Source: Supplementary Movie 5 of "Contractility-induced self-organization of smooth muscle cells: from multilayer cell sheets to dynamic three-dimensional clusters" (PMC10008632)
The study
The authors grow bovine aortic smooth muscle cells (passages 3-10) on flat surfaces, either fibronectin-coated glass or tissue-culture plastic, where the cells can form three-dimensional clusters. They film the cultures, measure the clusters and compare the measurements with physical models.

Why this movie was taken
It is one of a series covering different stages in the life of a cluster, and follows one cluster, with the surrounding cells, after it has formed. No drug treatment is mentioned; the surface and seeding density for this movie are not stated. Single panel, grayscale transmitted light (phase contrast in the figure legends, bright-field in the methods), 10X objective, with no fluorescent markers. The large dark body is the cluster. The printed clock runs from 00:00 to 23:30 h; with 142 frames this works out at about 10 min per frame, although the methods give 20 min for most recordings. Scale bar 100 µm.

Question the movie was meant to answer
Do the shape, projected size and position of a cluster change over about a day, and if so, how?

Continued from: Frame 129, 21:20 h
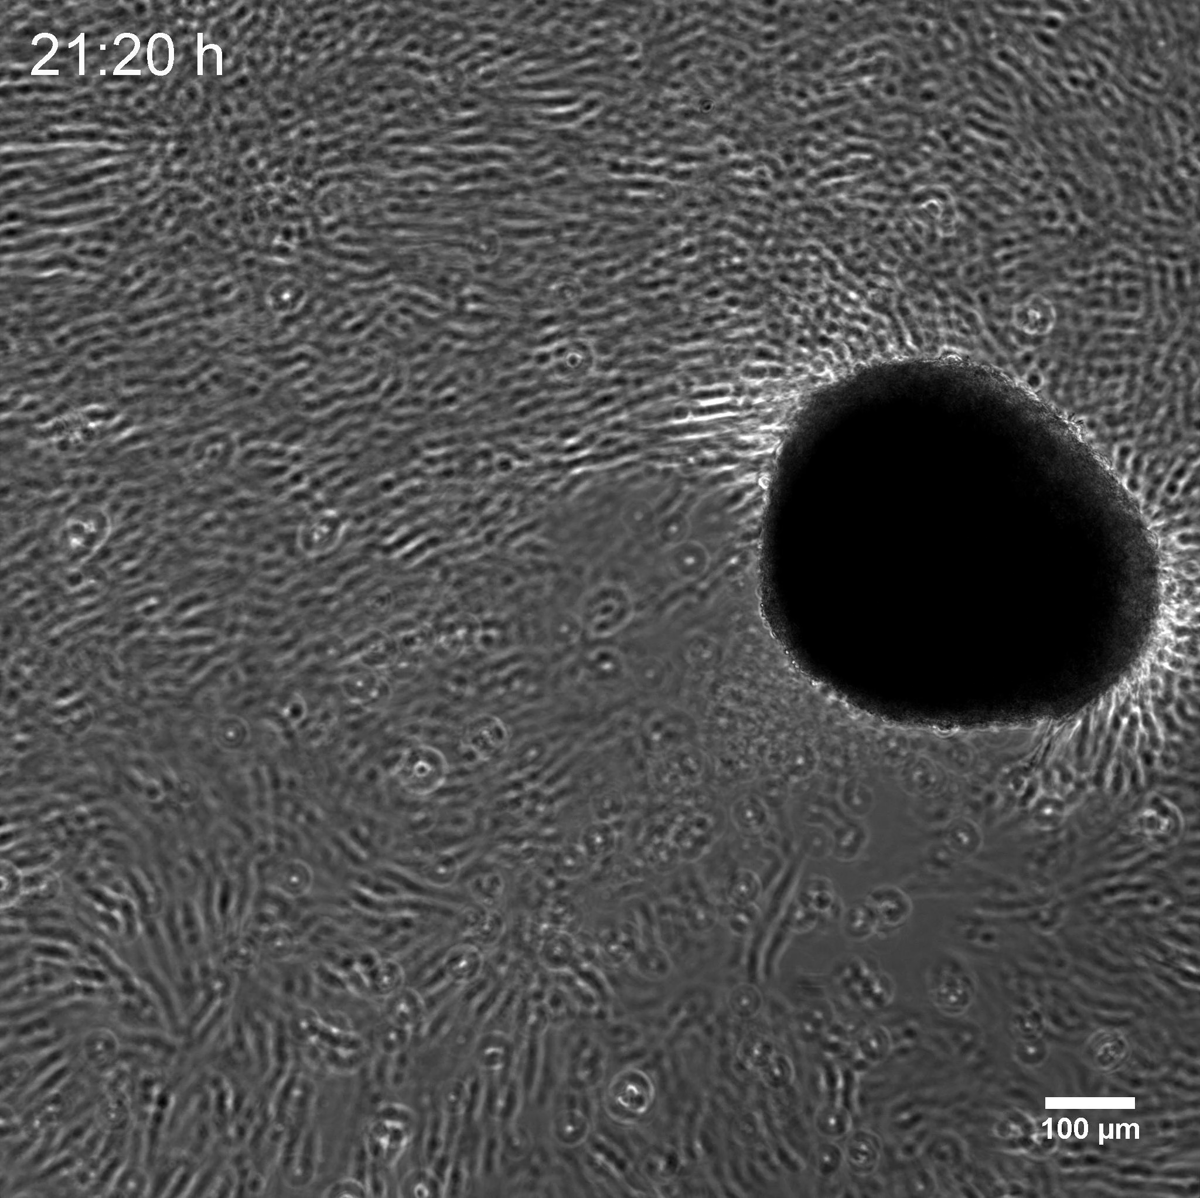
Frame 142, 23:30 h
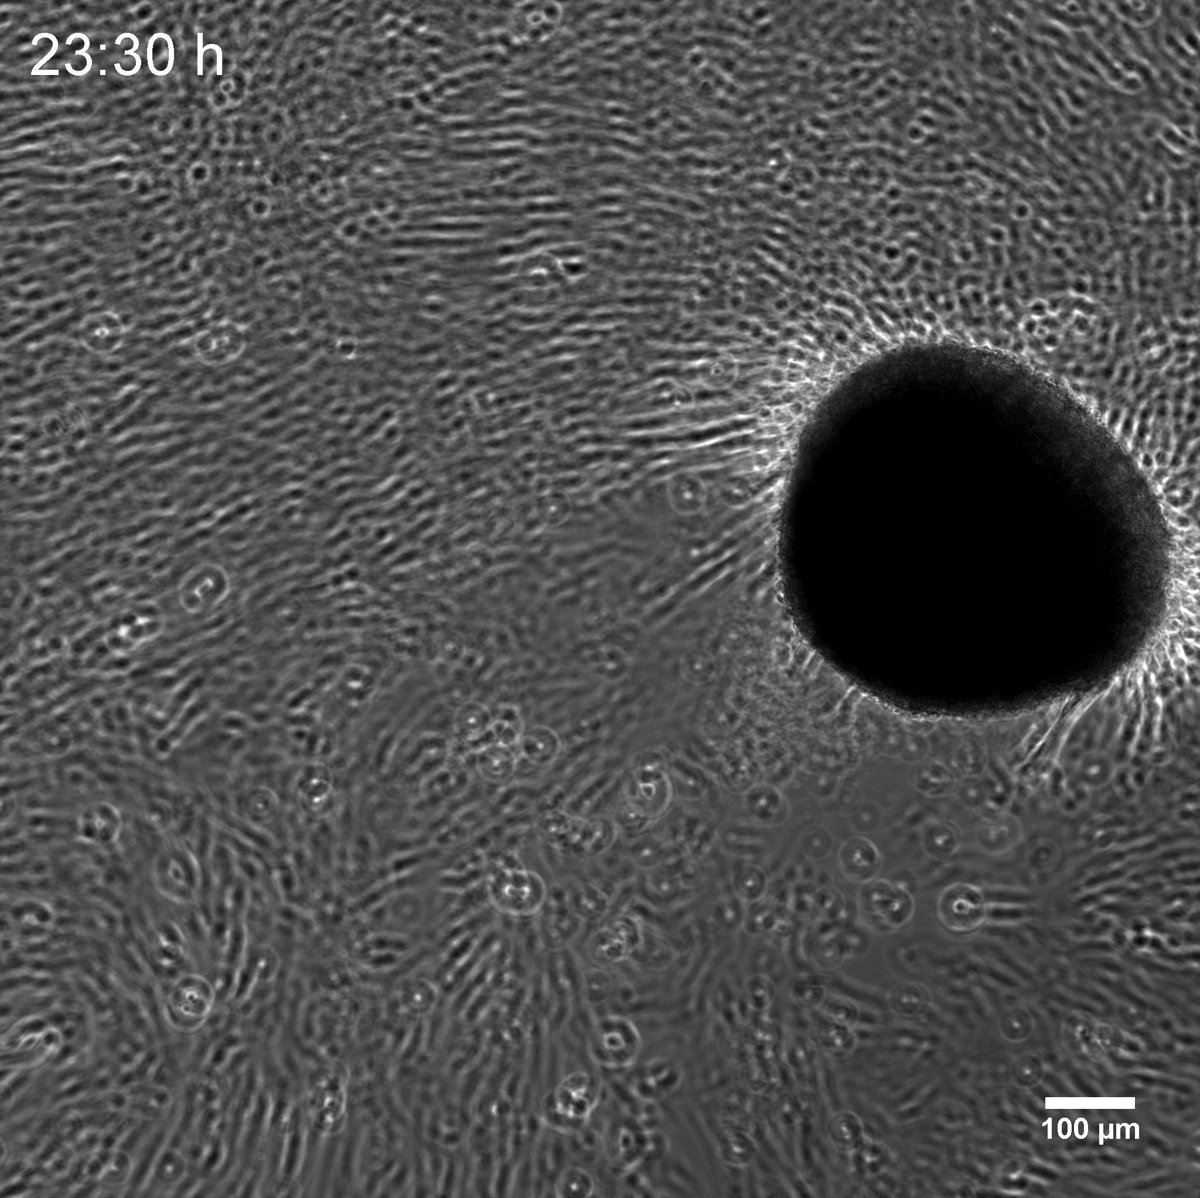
The cluster is close to a rounded, slow-moving state, creeping at about 10 µm/h. Over 130 minutes the lobe's trailing edge withdraws about 20 µm and the other borders shift only 10–20 µm, toward the sheet and narrow end. Projected area is nearly unchanged and the body is now roughly 450 by 400 µm, still slightly egg-shaped. Cohesive tension has probably lost most of its leverage as curvature evens out, although the persisting asymmetry suggests uneven attachments still shape it.

Contacts reappear on the vacated side: short radial strands stud the smooth trailing border from about 22:20, and by 22:50 oblique elongated cells cross part of the bare gap to reach the lobe. They are probably cells migrating back or spreading out, and may add drag, though the earlier fringe proved temporary. A paler rim widens along the sheet-facing flank, suggesting a thinner margin there, so thickness has not fully evened out as I expected.

Over the day the cluster shortened from about 800 µm, lost projected area and travelled toward the sheet, fastest as its anchors failed. Meanwhile the sparsely populated surface it left behind became almost fully covered by cells, through migration or division.

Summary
Smooth muscle cells probably pull on one another and on the substrate with actomyosin. Cohesion and contraction round the cluster, while sheet cells and substrate adhesions resist or redirect it; in embryonal carcinoma (F9) cell aggregates, blocking myosin II or ROCK lowers tissue surface tension (PMC3563668). At 00:00 h the cluster was a pear-like body about 800 µm long at the margin of an aligned sheet. Until about 10:30 h it mainly rounded, retracting its wide lobe, shortening to about 545 µm and becoming more opaque as cells probably piled up. It also crept narrow end first.

From about 12:00 h it moved toward the sheet with little further rounding. Its far-side tissue tore into taut strands by 14:20 h, and these released in turn until 16:00 h; the cluster slid fastest, about 165 µm/h, as the last long bundle let go near 15:50 h. It then slowed, made a second, smaller burst near 18:50 h as trailing threads failed, and shortened a little more. By 23:30 h it was about 450 by 400 µm, slightly egg-shaped and creeping at about 10 µm/h. A few cells again reached its vacated side, and the once sparse surface was nearly covered.

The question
Yes, all three changed. The cluster went from elongated pear to nearly round egg, its projected area fell by roughly a third (30–37%, depending on where its blurred early edge is drawn), mostly in the first 10 hours, and its centre moved about 535 µm toward the narrow end and the sheet. Part of that shift comes from one-ended shortening.

The movie answers clearly for shape and size (00:00, 07:30 and 23:30 h) and also for position: the surrounding cells share no shift of more than about 30 µm over the day, and that runs opposite to the cluster, so stage drift does not explain its travel. Forces, height and volume are not measured, so it cannot separate compaction from heightening or cell loss.

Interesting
1. Far-side strands fail one after another as the cluster accelerates (14:30–16:00 h), and a second burst accompanies failure of trailing threads (18:50 h). The few survivors may each carry more load, making detachment self-reinforcing. The coincidence is clear, but the causal order is not. Cutting single strands by laser over a traction-force substrate would show whether release precedes movement.

2. Sheet cells become radially aligned to about 200 µm beyond the cluster (07:30 and 14:30 h), perhaps because its pull strains and orients the sheet. Much of this fan loses its order while the cluster slides into it (15:00–18:20 h), as expected if tension relaxes, though the cluster may simply overrun it. I am fairly confident of the alignment and moderately of the cause, since contact guidance or migration could contribute. Tracking sheet displacement before and after blebbistatin, or after cutting the sheet away from the cluster, would test this.

3. Grainy residue lies on substrate the cluster has vacated, beside its trailing border at 23:30 h. It could be matrix, torn adhesions or membrane, or dying cells, and might guide the returning cells. I am unsure of its identity. Staining for fibronectin, integrin, membrane and a death marker, with cell tracking over it, would distinguish these.

